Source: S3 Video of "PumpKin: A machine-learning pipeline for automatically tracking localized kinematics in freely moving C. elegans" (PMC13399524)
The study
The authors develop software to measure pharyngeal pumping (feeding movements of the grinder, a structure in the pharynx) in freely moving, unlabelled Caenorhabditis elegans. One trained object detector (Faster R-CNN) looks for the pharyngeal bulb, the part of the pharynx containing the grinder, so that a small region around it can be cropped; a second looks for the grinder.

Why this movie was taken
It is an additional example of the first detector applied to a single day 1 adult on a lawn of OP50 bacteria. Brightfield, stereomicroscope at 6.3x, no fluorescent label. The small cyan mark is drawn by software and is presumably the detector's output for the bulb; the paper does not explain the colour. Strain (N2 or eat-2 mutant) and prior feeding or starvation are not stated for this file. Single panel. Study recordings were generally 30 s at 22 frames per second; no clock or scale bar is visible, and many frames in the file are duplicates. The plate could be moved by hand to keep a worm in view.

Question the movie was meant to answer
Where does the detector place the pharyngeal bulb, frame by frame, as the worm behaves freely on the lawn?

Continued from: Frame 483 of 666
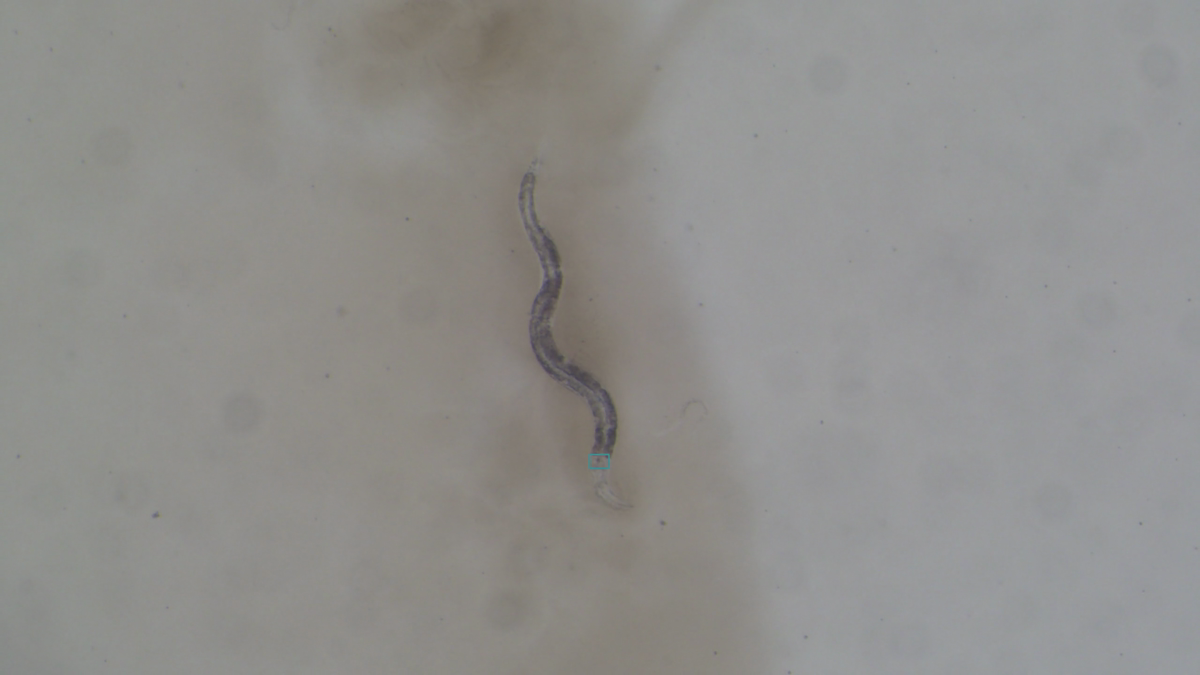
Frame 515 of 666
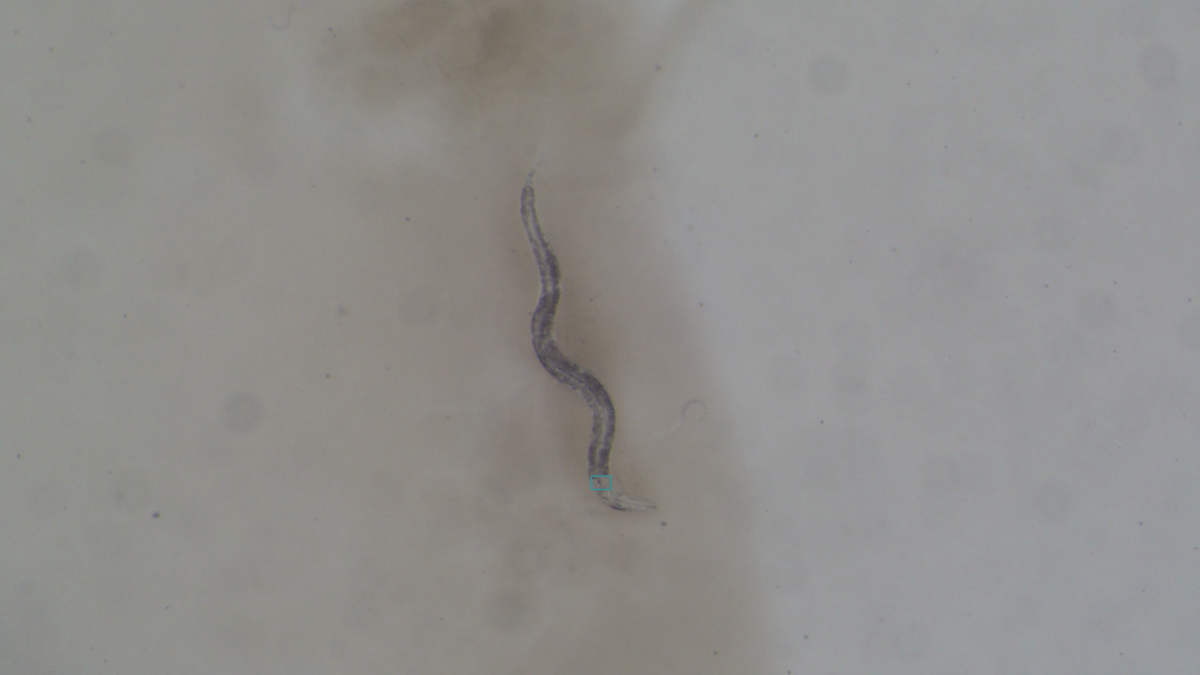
The worm pauses briefly, then crawls forward again and steers into a much sharper head bend. For about the first third of the interval the bulb holds still while the nose partly straightens. The bulb then advances steadily by about a twentieth of a body length. The tail also moves forward, but less far, and the trunk slides through nearly its old curves, consistent with renewed B-type motor neuron drive.

As the body advances, the nose swings back to the same side until the head lies almost at right angles to the neck. The head muscles on the inner side of this bend are probably shortening strongly. The bulb closes in on the bend, which stays roughly fixed on the plate and so shifts tailward along the body. This supports the start of a new body wave, though it has not yet reached the trunk.

The box follows the bulb, narrowing while the head is straighter; pumping remains unresolved.

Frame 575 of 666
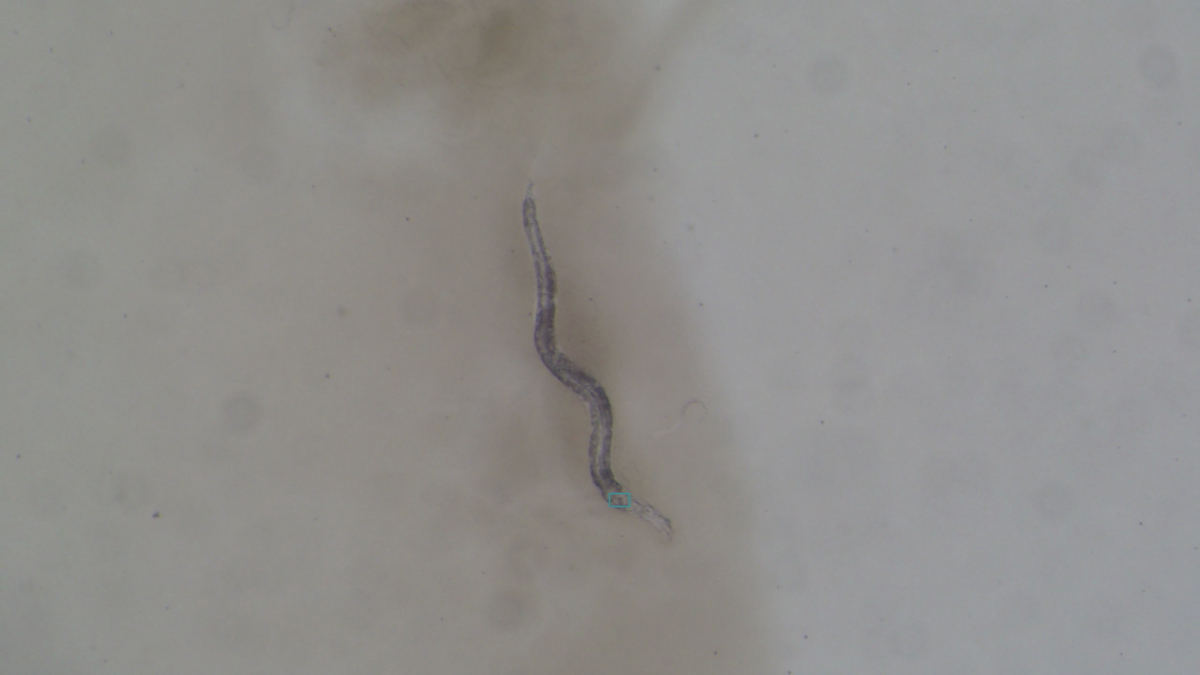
The worm carries its forward crawl through the neck bend, so the body wave begun at the head has now reached the front of the intestine. The trunk and tail advance together by about a thirtieth of a body length, mainly in the middle of the interval, so the whole body is moving. The terminal bulb shifts nearly twice as far, about a twentieth, partly because it is carried sideways around the bend. The bend stays nearly fixed on the plate while the bulb and then the front of the intestine turn into it, as expected if B-type motor neurons pass the bend tailward. At the rear, the last of the old hook straightens as the tail follows the trunk.

The nose swings partly out of its near-right-angle bend, flicks back once, then swings out again and holds. Head muscles on the inner side are probably relaxing, while the brief flick resembles the earlier exploratory swings. The box stays on the presumed grinder as the bulb rounds the bend; pumping remains unresolved.

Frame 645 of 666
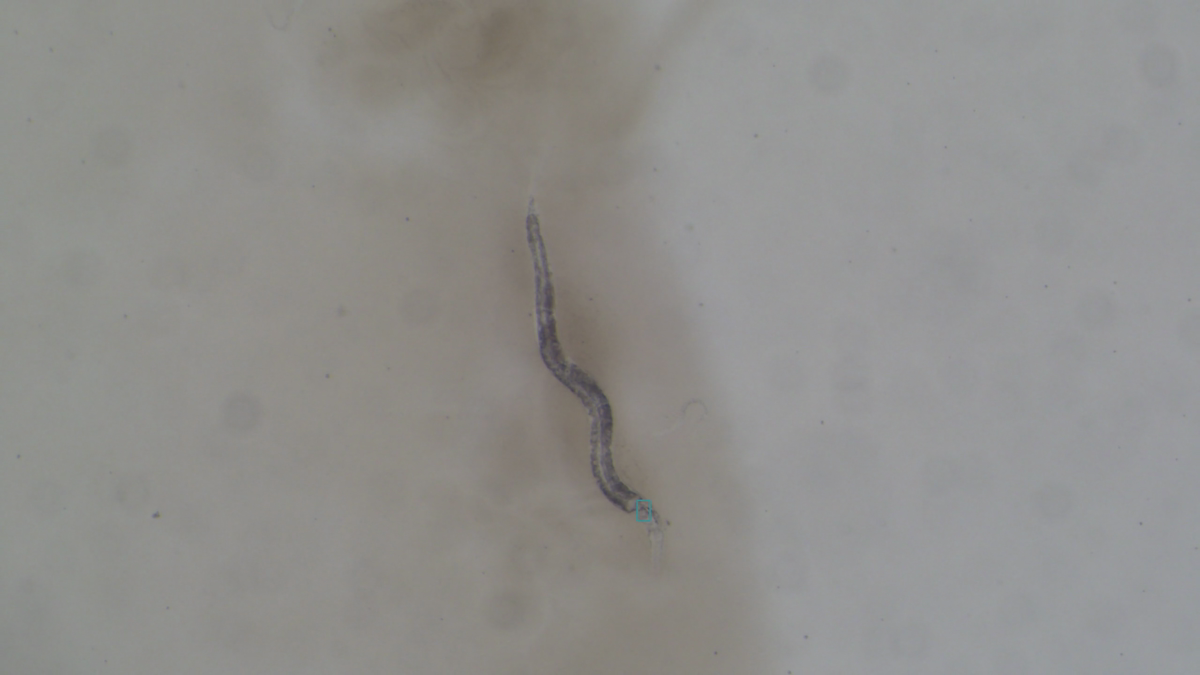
The worm keeps crawling forward and adds the next, opposite bend at its head while the earlier neck bend passes back onto the intestine. The terminal bulb advances by about a sixteenth of a body length, slowing at the end. The tail stays nearly still for roughly the first third of the interval, then follows for a shorter distance. The front of the intestine slides through the neck bend, which stays nearly fixed on the plate and so moves tailward along the body, again consistent with B-type motor neuron drive.

Early on, the nose swings to the other side and stays mostly bent that way as the bulb approaches. Head muscles on that side are probably shortening, perhaps under SMD and RMD control. Alternating bends with steady advance favour a continuing body wave over another exploratory flick.

A small pale pocket is visible again at the front of the intestine, where it had collapsed during the anterior contraction. The gut front is probably reopening as that contraction is undone or as pumping delivers new food, though the changed viewing angle could contribute. The box turns from wide to tall but stays with the bulb; strokes cannot be read on the moving head.

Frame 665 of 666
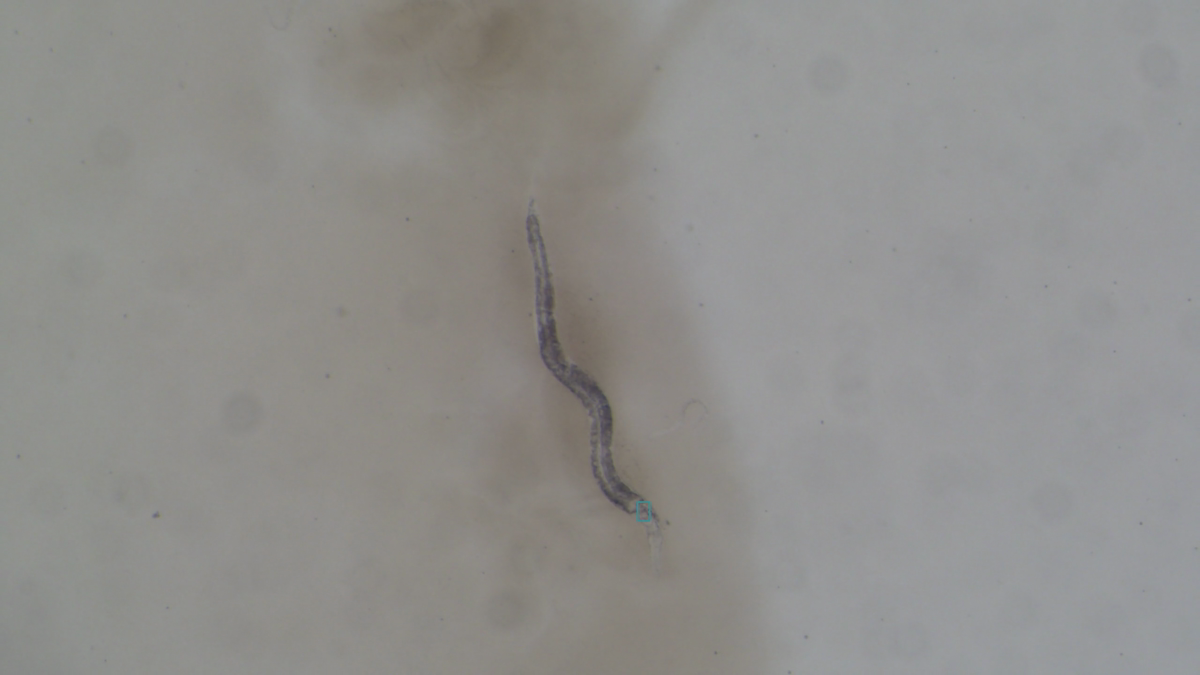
The worm pauses its forward crawl, with the new head bend held in place and the body wave stalled. The terminal bulb and front of the intestine stay put, the tail creeps forward by at most a hundredth of a body length, and the trunk keeps its S-curve. Body-wall muscles are probably holding posture while forward drive drops, in keeping with the earlier stops and starts. The hold is too short to call a lasting change of state, and no reversal begins.

With the head nearly still, the box disappears briefly around frame 653 although the bulb remains in view, then returns to the same place. Fast movement therefore does not explain that miss. The box also changes size without the head turning, which again points to detector variation. The presumed grinder shows no clear stroke here even though strokes could be read during the earlier stillness, probably because dark folds of the bent neck now overlap it. Whether the worm is pumping at the end stays unknown.

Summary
Three motor systems act in this worm: body-wall muscles bend and propel it, the pharynx pumps food, and the intestine with its muscles empties the gut. If the file runs near 22 frames per second, it lasts about 30 s. The worm crept forward until about frame 157, its nose flicking on a faster rhythm than its trunk, then paused. It backed up from about frame 205 to 290. It then carried out a complete defecation cycle. The rear body shortened by about an eighth from about frame 316 to 345 while mid-body stayed in place, and relaxed into a hooked tail bend by about frame 403. At frame 411 the front contracted, pulling the bulb back, and by frame 423 material appeared beside the anus. From other work, an intestinal calcium wave and proton release trigger the posterior contraction, and AVL and DVB drive expulsion (PMC4657007, PMC9120479); none of these is visible here. From about frame 464 the worm went forward again, alternating head bends passed back to the front of the intestine by frame 645, and it paused. Its tail ended about a seventh of a body length ahead of its start. Grinder strokes are readable while the head is still, most clearly from about frame 339 to 397, so the worm probably fed through the posterior contraction.

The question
The movie answers this largely. The detector places the bulb in the pale head, just in front of the intestine and around a small dark spot. That spot is presumably the grinder, because it alternates rapidly between two positions. The box follows that site through a strong head bend (frame 157), a reversal (221–309), the posterior contraction (361), a near-right-angle nose bend (515) and forward crawling around a bend (575–645). Its placement is hardest to judge after the anterior contraction (from about frame 415), when the bulb is pressed back and the box takes in the dark front rim of the intestine. Its one noted miss, briefly around frame 653, came while the head was nearly still. The box's shape changes partly with head orientation and partly without it. Placement accuracy cannot be measured because no independent bulb outline, confidence score or fluorescent pharynx is shown. The strokes run near five per second if the file plays at 22 frames per second, but that is close to the sampling limit, so no firm rate can be given.

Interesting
1. Crawling and defecation follow one another: a retreat before the posterior contraction, a slight backward slip between the contractions, and forward crawling after expulsion. About 4.3 s separate the starts of the two contractions at 22 frames per second, near the 4.5 s reported in other work, which also found retreat before expulsion and advance after it (PMC4657007). I am sure of the sequence, less sure that the first retreat belongs to it, since one cycle could coincide by chance. Recording several cycles, with intestinal calcium imaged, would test this.

2. The pale pocket at the front of the intestine swells during the posterior contraction, collapses during the anterior one and is visible again by frame 645. It probably reports gut contents being pushed forward, then back and out, then replaced. Confidence is moderate for the first two steps and low for refilling, since viewing angle changes. Fluorescent food, with pumping counted at a higher frame rate, would distinguish refilling from simple relaxation.

3. Nose swings continue while the trunk creeps or retreats (frames 73–309), so head and trunk control can be uncoupled. Mild reversals may leave RIM tyramine signalling weak. I am moderately sure of the uncoupling, but the tyramine link is a guess. Imaging RIM calcium, and comparing *tdc-1* mutants and touch-evoked reversals, would test it.

